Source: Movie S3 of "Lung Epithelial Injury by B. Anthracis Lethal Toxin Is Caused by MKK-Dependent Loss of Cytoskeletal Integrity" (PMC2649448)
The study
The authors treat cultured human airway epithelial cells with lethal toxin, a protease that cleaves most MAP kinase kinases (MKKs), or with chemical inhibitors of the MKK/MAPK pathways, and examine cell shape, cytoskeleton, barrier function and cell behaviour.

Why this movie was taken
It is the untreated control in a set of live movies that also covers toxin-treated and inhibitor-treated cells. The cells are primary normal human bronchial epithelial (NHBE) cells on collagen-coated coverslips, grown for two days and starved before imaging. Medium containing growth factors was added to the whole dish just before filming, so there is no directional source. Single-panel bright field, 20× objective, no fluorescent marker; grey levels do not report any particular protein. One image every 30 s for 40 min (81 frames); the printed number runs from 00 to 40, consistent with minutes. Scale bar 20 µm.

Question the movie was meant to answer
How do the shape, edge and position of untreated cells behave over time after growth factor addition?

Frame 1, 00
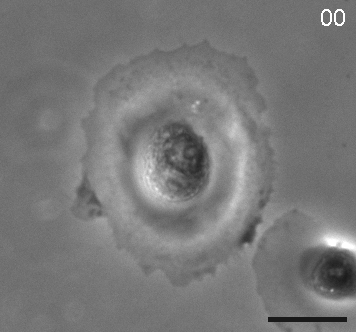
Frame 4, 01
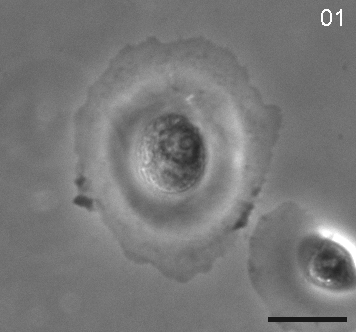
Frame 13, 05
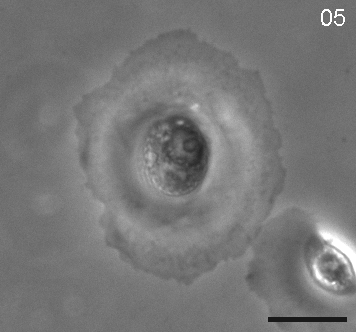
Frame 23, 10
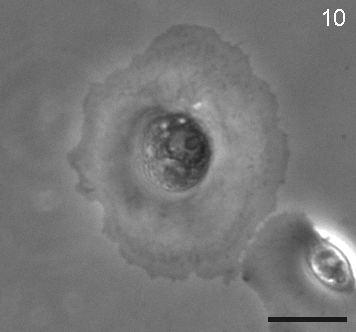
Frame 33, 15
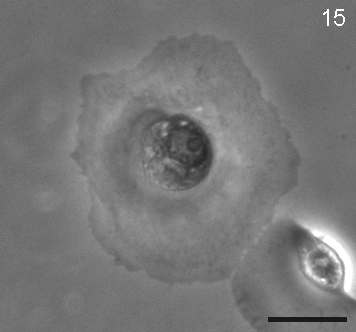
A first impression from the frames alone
One spot on the margin collapses again and again for about 30 min but never becomes the rear. Seen: the dense flap that collapses at clock 00-02 sits at about the same place as the later notches around frames 21-23, 41-47, 58-61 and 65. New lamella refills the notch each time, and the rim heals over by frame 71. Meanwhile the upper margin, which turned concave later, fails to refill and becomes the rear. Around frames 44-47 both concavities are open together. Inference: the cell may hold two competing retraction sites, and the winner is the one that stops re-protruding, not the one that collapses first or most often. The fixed place suggests either a poorly adhesive collagen patch or a persistent contractile or adhesion hotspot in the cell. The notes describe each collapse but not that they share one site.

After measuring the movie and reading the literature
Cell edge keeps retreating to one near-fixed line
In one untreated airway cell, thin flaps of edge on one flank were pushed out and withdrawn four times in about 35 minutes, each time back to nearly the same line, while a different side slid inward once and became the cell's back.

The cause cannot be tested here: bright field shows neither adhesions, actin nor collagen. What follows concerns one cell and four events.

An untreated bronchial cell starts nearly round and becomes a crescent with its back at the upper left. The first reader noticed that the lower left flank collapsed repeatedly without becoming the back. That is correct. Contours of all 81 frames and raw crops show notches in frames 1-13, 20-33, 36-49 and 56-70, 4-6 um deep. The second refill is so brief that an automatic threshold merges two notches, and the last depth is overestimated. The stretch is notched in 63 of 81 frames; no other sector exceeds 25. Random rotation matches this in at most 1 of 2000 trials.

'One spot' is slightly too strong. After correcting stage drift with two specks, the notch areas share 47-96% of the smaller one, but IoU is only 0.13-0.53, and the deepest point shifts about 6 um along the edge.

The repeated event is loss of a thin flap. Each peels back at 1.1-1.8 um/min to a line that holds within 1-1.7 um from frame 10, except where it cannot be traced in frames 15-20. It remains visible under two of the four refills, with a dark line parallel to it; in the last two, lobes slide in from the sides and meet. The upper margin instead retreats from about frame 18 without lasting re-expansion.

The best explanation is ordinary lamellipodial cycling over a margin held by an anchored actin arc (about 0.55). Gaps of 8-10.5 minutes fit published epithelial cycles, though whole-movie rhythm is weak. A poorly adhesive patch or a contractile hotspot remains possible (about 0.2 each); the nucleus moved only 2 um along the relevant direction, so dish-fixed and cell-fixed are poorly separated. Competition between two sites is unsupported: both are open in frames 31-33 and 36-49, but their movements are not significantly related (-0.14, p=0.24), with little power.

None of five other movies repeats it, including the only other untreated NHBE movie; S11 has a single notch, overgrown once. These comparisons are by eye.

The source passages read and Figures 3, 4, 5 and S3 do not show it. The nearest paper opened, PMC3914813, covers the cycles; what is left is their recurrence on one near-fixed base while another margin becomes the rear. This is a modest new case of known behaviour.

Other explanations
(a) Poorly adhesive collagen patch, about 0.2. FOR: the base is near-fixed on the dish. AGAINST: lamella covers most of the site from frame 71 (a shallow notch returns at 79-81), and the deepest point drifts. Can coexist with an arc. 
(b) Contractile hotspot carried by the cell, about 0.2. My nucleus test is weak: the nucleus moved 35 px in frames 50-81 but only 8 px (2 um) along the notch direction, so cell-fixed and dish-fixed are poorly separated. AGAINST: contraction never draws the base inward. 
(c) Two sites competing to be the rear (an added claim, not exclusive), about 0.07. FOR: both open together in frames 31-33 and 36-49; uncorrected correlation -0.26, the sign competition predicts. AGAINST: drift-corrected -0.14, circular-shift p=0.24; the upper margin retreats from about frame 18 whether the notch is open or shut. With about three cycles the test has little power, so competition is unsupported rather than excluded. 
(d) Contour, halo or stage-drift artefact, <0.03: episodes are visible raw and persist after drift correction. 
(e) Chance clustering within this cell: at most 1 of 2000 rotations; says nothing about other cells.

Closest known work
NEAREST, PMC3914813 (passages opened): model of transient lamellipodia fitted to PtK1 epithelial data of Burnette et al. (original not opened): whole-lamellipodium growth and collapse in about 10-min, 5-10 um cycles that leave actin arcs. Same: timing, size, collapse. Left as new: four cycles on one short stretch with a near-static base, followed while another margin becomes the rear, in one cell. 
PMC7463699 (passages opened): spreading fibroblasts form a rear where protrusion stops; a crescent can have two stable concave areas. Different: no refilled second concavity in the passages read. 
PMC2535565 (passages opened): adhesions set the lamellipodium/lamellum boundary from which lamellipodia protrude; same idea as the fixed base, with markers. 
PMC4167701 (passages opened): adhesions mature where the lamellipodium cycles without net advance; cycles there about 1 min. 
PMC12527913 (abstract only): concave epithelial edges close by purse string, convex ones crawl. 
PMC10881163 (abstract only): keratinocytes have one broad front and a stable trailing edge.

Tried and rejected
First contour run missed notches; replaced. Background phase correlation and a first speck match hit limits; replaced by two-speck tracking. First base search was limited to 74-92 px; repeated at 66-100 px with drift correction. Base not traceable in frames 1-9 and 15-20. Dark-line tracking hits its limit (64.5 px) in many frames; used only for about 26-56. Strict periodicity dropped. Competition test non-significant. My earlier 'the base does not follow the nucleus' was withdrawn as a strong argument. Rear contours after frame 51 not used for measurement. Automatic contours in S4, S6, S11 failed. Eight literature searches found no report of the exact pattern; this is not proof of absence.

